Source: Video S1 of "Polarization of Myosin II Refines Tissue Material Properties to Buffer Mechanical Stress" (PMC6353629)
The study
The authors stretch explanted wing imaginal discs from late third-instar Drosophila larvae and ask how this epithelium responds to mechanical force, with attention to the actomyosin cytoskeleton.

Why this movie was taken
It is an example of the tests used to measure the stiffness (Young modulus) of the tissue. A living disc in culture medium is stuck with CellTak across two small glass coverslips, one on a static rod and one on a flexible rod. A motorised micromanipulator applies the stretch while force is recorded. Discs were first preconditioned by five small stretches and rested for 2.5 min, then stretched to set distances (0.3 to 0.8 mm) at 0.01 mm/s; which step is shown is not stated. Single greyscale view; genotype and any marker are not given. The printed clock runs in seconds from 0 to forty-odd. Scale bar 50 µm.

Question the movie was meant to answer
How does the shape of a whole wing disc change during a controlled pull, as a basis for calculating its stiffness?

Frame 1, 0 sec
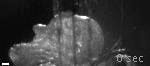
The wing imaginal disc is a flattened epithelial sac, the larval precursor of the adult wing and the dorsal thorax (notum). From other work, tall pseudostratified columnar cells form the disc proper, a thin squamous peripodial layer covers their apical side across a narrow lumen, and a collagen IV-rich basement membrane encloses the sac. E-cadherin junctions link neighbouring cells to apical actomyosin belts, so a pull at one place is carried across the sheet. Its resistance should combine cortical actomyosin, junctions, basement membrane and the unfolding of slack tissue; this test records their sum, as force against extension.

The disc is now in its starting state, before visible deformation. It keeps a broad, smoothly rounded lobe, probably the pouch and surrounding hinge, and a narrower, lobed end that is probably the notum, with creases where they meet suggesting folds still holding spare length. Straight dark lines crossing the tissue are probably coverslip edges; if so, the strip roughly 105 µm wide between the two clearest is likely the free span that will take most of the strain, along the disc's long axis. The rounded outline, with no obvious waist or tear, suggests low external load, although preconditioning may already have removed some slack. Individual cells and actomyosin cannot be resolved here.

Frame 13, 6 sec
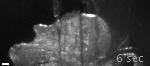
The disc is now being pulled along its long axis, and it yields mostly close to the static glass. The gap between the two clear lines widens from about 105 to 155 µm, at roughly 8 µm/s, a little under the programmed 10 µm/s, which supports reading them as coverslip edges. Within the gap, the tissue just inside the static edge lengthens about 1.8-fold, while the half nearer the pouch lengthens only about 1.3-fold and is largely carried along. In another stretching set-up, the folds between pouch and notum opened and made that region extend more than the rest (PMC3808387), so slack hinge folds are probably opening here first. The distal pouch lobe travels almost as a rigid cap with its bright landmarks, so it seems well stuck to the moving glass, while the far notum tip stays put.

Tissue at and just behind the static edge also deforms: its rounded shoulder is drawn down into a slope, and the notum just behind the edge creeps about 7 µm toward the span. The earlier expectation that strain falls mainly in the free span therefore needs a small softening; some tissue is probably unfolding or sliding over the static glass, so gap widening may overstate cell strain. Within six seconds, passive unfolding and stretching of cells, cortex and basement membrane is likelier than growth or extensive neighbour exchange. No tear is visible.

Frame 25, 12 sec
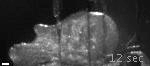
The disc keeps yielding to the pull, and the stretch now spreads from the static side into the tissue nearer the pouch. The span grows steadily from about 155 to 210 µm, roughly double its starting length. Tissue just inside the static edge, which gave most in the first six seconds, now lengthens only about 1.2-fold, while the half nearer the pouch lengthens about 1.5-fold. That shift suggests that the first slack, probably hinge folds, has partly run out and that load is passing to more of the sheet, although unfolding may still contribute. The pouch cap moves without obvious shape change, so its adhesion appears to hold.

The span's free margin straightens into a taut slope, as expected if tension is rising and pulling slack cell sheets into line. The notum tip stays fixed, but tissue just behind the static edge creeps about 5 µm toward the span, so some lengthening is still drawn from there. Cell cortices, junctions and basement membrane probably share the load increasingly as slack runs out; active myosin remodelling would probably take longer. No tear is visible.

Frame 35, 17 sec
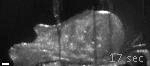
The disc is still lengthening smoothly, with no sign yet of failure or a sudden slip. The span grows from about 210 to 255 µm, nearly 9 µm/s, close to the programmed speed. Displacement is graded: landmarks move about 15 µm near the static edge, 30 µm farther along and 35 µm near the moving edge, which itself advances about 44 µm, while the pouch cap rides along undeformed.

A bright spot on the notum side, behind the static edge, also advances about 10 µm, although the notum tip stays fixed. So up to a quarter of the new gap may be tissue fed forward by sliding or unfolding, and gap-based strain would make the disc look softer than its cells are.

Fine streaks along the pull sharpen across the static edge, and the lower margin there draws slightly inward. Both fit tension aligning folds or basement membrane while the sheet narrows sideways, although slight sideways drift of the pouch could contribute. The steady extension is imposed by the motor, so stiffening would appear mainly in the force record, not here.

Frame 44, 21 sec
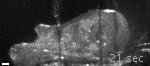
The disc keeps elongating under the imposed pull, still without a visible tear or sudden slip. The bridging span lengthens from about 255 to 290 µm, about 2.7 times its starting gap, at a steady 8 µm/s or so. A landmark over a quarter of the way along advances about 17 µm and one three-quarters along about 30 µm, so the stretch remains distributed. The pouch cap translates almost undeformed, consistent with firm adhesion.

Tissue is still recruited from the notum: its bright spot advances another 8–10 µm and the notch margin is drawn inward, deepening the notch, while the notum tip stays put. About a quarter of the new gap may therefore still be feed-in, by unfolding or sliding.

The free margin loses nearly all of its remaining bulge beside the static edge and becomes nearly straight there, as expected of a tensioned sheet. The pouch also drifts slightly sideways, so the pull is not perfectly axial. Cortex, junctions and basement membrane probably carry growing load, but their shares cannot be separated here.

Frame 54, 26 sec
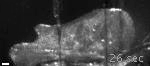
The disc is still yielding smoothly to the imposed pull. The bridging span lengthens from about 290 to 330 µm at a steady 7–8 µm/s, to more than three times its starting gap, with no slip or visible tear. A landmark about a third of the way from the static glass advances roughly 20 µm and one at three-quarters about 30 µm. The stretch therefore remains shared along the tissue, perhaps slightly less near the pouch, where the sheet is wider and stress should be lower.

The notum streak behind the static edge creeps forward about 5–10 µm and now reads as a longer row of spots along the pull. So feed-in continues at roughly a fifth of the gap increase, and tissue there is probably being stretched or unfolded as well as dragged.

The free margin is nearly straight, as in a taut sheet, but continued sideways drift of the pouch tilts it too. Whether cell cortices or basement membrane carry most of the load cannot be seen here.

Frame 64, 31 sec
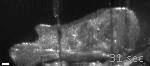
The disc keeps lengthening without visible failure, and its bridging tissue is now drawn into a more elongated, fibre-like arrangement. The span grows from about 330 to 370 µm at a steady 8 µm/s. A landmark nearly a third of the way from the static glass advances about 20 µm, one at three-quarters about 30 µm, and the edge 40 µm, so stretch is still shared. The pouch cap, constant until now, begins to lag: its outer rim falls about 6 µm behind the moving edge and a bright landmark inside it about 4 µm. That is close to the limit of measurement, but it may mean that tension is starting to draw on the gripped tissue.

The free margin, formerly almost straight, now curves slightly inward near the static edge, as expected if the sheet narrows sideways under tension, although sideways pouch drift contributes. Separate bright spots beneath it increasingly line up along the pull from notum to pouch, probably on a fold ridge or tissue margin pulled taut. Notum tissue behind the static edge advances another 10 µm or so while the notum tip stays fixed, so feed-in continues.

The cells probably elongate along the pull, but this view cannot resolve them.

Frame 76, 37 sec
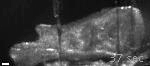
The disc still lengthens without a visible tear, but much of the new extension now comes from tissue beside the moving glass. The span grows from about 370 to 410 µm at roughly 7 µm/s. The stretch of tissue between a bright spot just short of the moving edge and the edge itself lengthens from about 33 to 50 µm, so roughly two-fifths of the new gap opens in the last tenth or so of the span. Landmarks a third and three-quarters of the way along advance almost alike, about 23 and 26 µm, so the middle of the span now extends little.

Part of that local gain is pouch tissue entering the gap: a landmark under the moving glass ends up about 7 µm closer to its edge, and the outer pouch rim advances some 10 µm less than the edge. The pouch is therefore no longer a firmly held cap; its tissue is probably being stretched or peeled from its adhesive there.

On the notum side, the bright streaks and notch shift by only a few micrometres, so feed-in there has nearly stopped. The middle and notum side may have stiffened as slack and folds ran out, passing extension to the wide, less stretched tissue by the pouch, but loss of grip would look similar and only the force record could confirm stiffening.

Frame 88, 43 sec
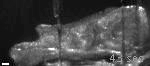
The disc is still lengthening without a visible tear, and the imposed extension has gradually slowed. The span grows from about 410 to 450 µm, more than four times its starting gap, at roughly 6.7 µm/s, against nearly 9 µm/s at 6–17 sec. The slowdown has built up over some twenty seconds, and the static glass does not visibly move. If the moving glass sits on the flexible rod, a growing load would bend the rod and absorb part of the motor's travel. The slowdown would then be an indirect sign of rising tissue resistance, softening my earlier view that this appears mainly in the force record, although a change in motor speed is not excluded.

Extension stays concentrated at the pouch end: the tissue beside the moving edge lengthens from about 50 to 68 µm, close to half of the new gap. Landmarks a third and three-quarters of the way along advance only about 13 and 23 µm. The notum streak creeps 5–10 µm, so feed-in there has not quite stopped. A pouch landmark under the moving glass falls only a few micrometres behind the edge but the outer rim lags about 10 µm, so some pouch tissue is probably still being drawn out or losing grip. Gap-based strain therefore still overestimates how far the cells are stretched.

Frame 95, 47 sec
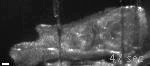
The disc has stopped being lengthened and has begun to shorten slightly. The span peaks near 457 µm at about 44–45 sec, then returns to roughly 447 µm by 47 sec, at about 4 µm/s from the first half-second of the return. Its tissue follows in a graded way: landmarks near the static edge move least, one about three-quarters along retreats some 5 µm, one close to the moving edge about 7 µm, and the pouch landmarks about 10 µm with the glass. The free margin stays nearly straight and no tear appears, as expected if the sheet is still under tension.

Viscous relaxation alone would let a bent rod spring outward, widening the gap, and active contraction seems unlikely within about two seconds. The motor has therefore probably begun to reverse, and stretched cortex, junctions and basement membrane recoil elastically. The turn is abrupt: the glass still advances at about 7 µm/s until 44 sec, so the gradual slowing before it was not simply a motor coming to rest. A dark mid-span crease keeps the same contrast through the turn, so no fold is seen to re-form. So small a return cannot show how much of the stretch is recoverable.

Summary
The wing disc is a folded epithelial sac. From other work, cell cortices joined by junctions, together with the basement membrane, resist pulling, while unfolding supplies extra length. Here the span between the glasses grows from about 107 µm at 0 sec to 210 µm at 12 sec, 330 µm at 26 sec and 410 µm at 37 sec. It peaks near 457 µm at 44–45 sec. There is no visible tear.

The stretch is shared but its main site moves. In the first 6 sec tissue just inside the static edge gives most (about 1.8-fold, against 1.3-fold nearer the pouch), probably as slack hinge folds open. From 6 to 12 sec the pouch-side half gives more, and until about 31 sec displacement is graded along the whole span. From 31 to 43 sec about two-fifths of the new gap opens beside the moving edge. Tissue feeds in from the notum side until about 31 sec, then only slowly. The pouch rides along almost undeformed until about 26 sec. It then increasingly lags the moving edge, by about 35 µm at the rim by 44 sec, probably through stretching or loss of grip. Extension slows gradually from nearly 9 to under 7 µm/s, possibly as load bends the flexible rod. By 47 sec the span has shortened to about 447 µm, probably because the motor reverses and the tissue recoils elastically. Contributions of actomyosin and basement membrane cannot be separated.

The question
The movie answers the shape question clearly but supports the stiffness calculation only partly. The disc changes from a broad, rounded lobe at 0 sec to a long, tapering sheet at 37–47 sec, with most deformation between the glasses. The visible whole disc lengthens from roughly 675 to 975 µm, about 45%, by 47 sec, because its ends are held on glass and hardly stretch. The gap grows about 4.3-fold at its peak, but some 50–65 µm of that is tissue entering from the notum side and about 15 µm from the pouch, so the tissue first in the gap lengthens perhaps 3.5-fold, part of it by unfolding. Gap-based strain therefore overstates cell strain. Near the static edge the free margin falls about 90 µm toward the axis, against the pouch's drift, so that side draws in there; elsewhere lateral narrowing is uncertain because the pouch drifts sideways and the lower margin is partly hidden. Force and thickness are not shown.

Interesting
1. The static-edge shoulder collapses about 70% by 12 sec and almost fully by 21 sec, and its margin then barely moves while the span grows another 1.6-fold. The tissue may first unfold, then stretch its cells. Another study also saw the folds between pouch and notum stretch most (PMC3808387). I am moderately confident; sliding could contribute. Imaging membranes and cross-sections during the pull, aligned with force, would test this.

2. Separate bright spots line up from notum to pouch, clear by 37 sec and still there at 47 sec, though fainter between the brightest patches. It could be a taut fold, margin, basement membrane or attached trachea that carries load disproportionately; the transverse connective trachea does run along the dorsal, notum part of the disc (PMC4423120). The alignment is clear, but its identity is not. Labelling collagen IV and trachea, then cutting the line or adding collagenase under tension, would test its role.

3. From 31 to 43 sec the tissue beside the moving edge doubles from about 33 to 68 µm, while the rest of the span lengthens only about 14%. The notum side and middle may have stiffened with stretch and passed extension to the pouch end, or the pouch may simply be losing grip. The shift is clear; its cause is not, because pouch tissue also enters. Fiducial beads on tissue and glass, with force recorded and with and without collagenase or myosin inhibition (for example Y-27632), would separate stiffening from slip.

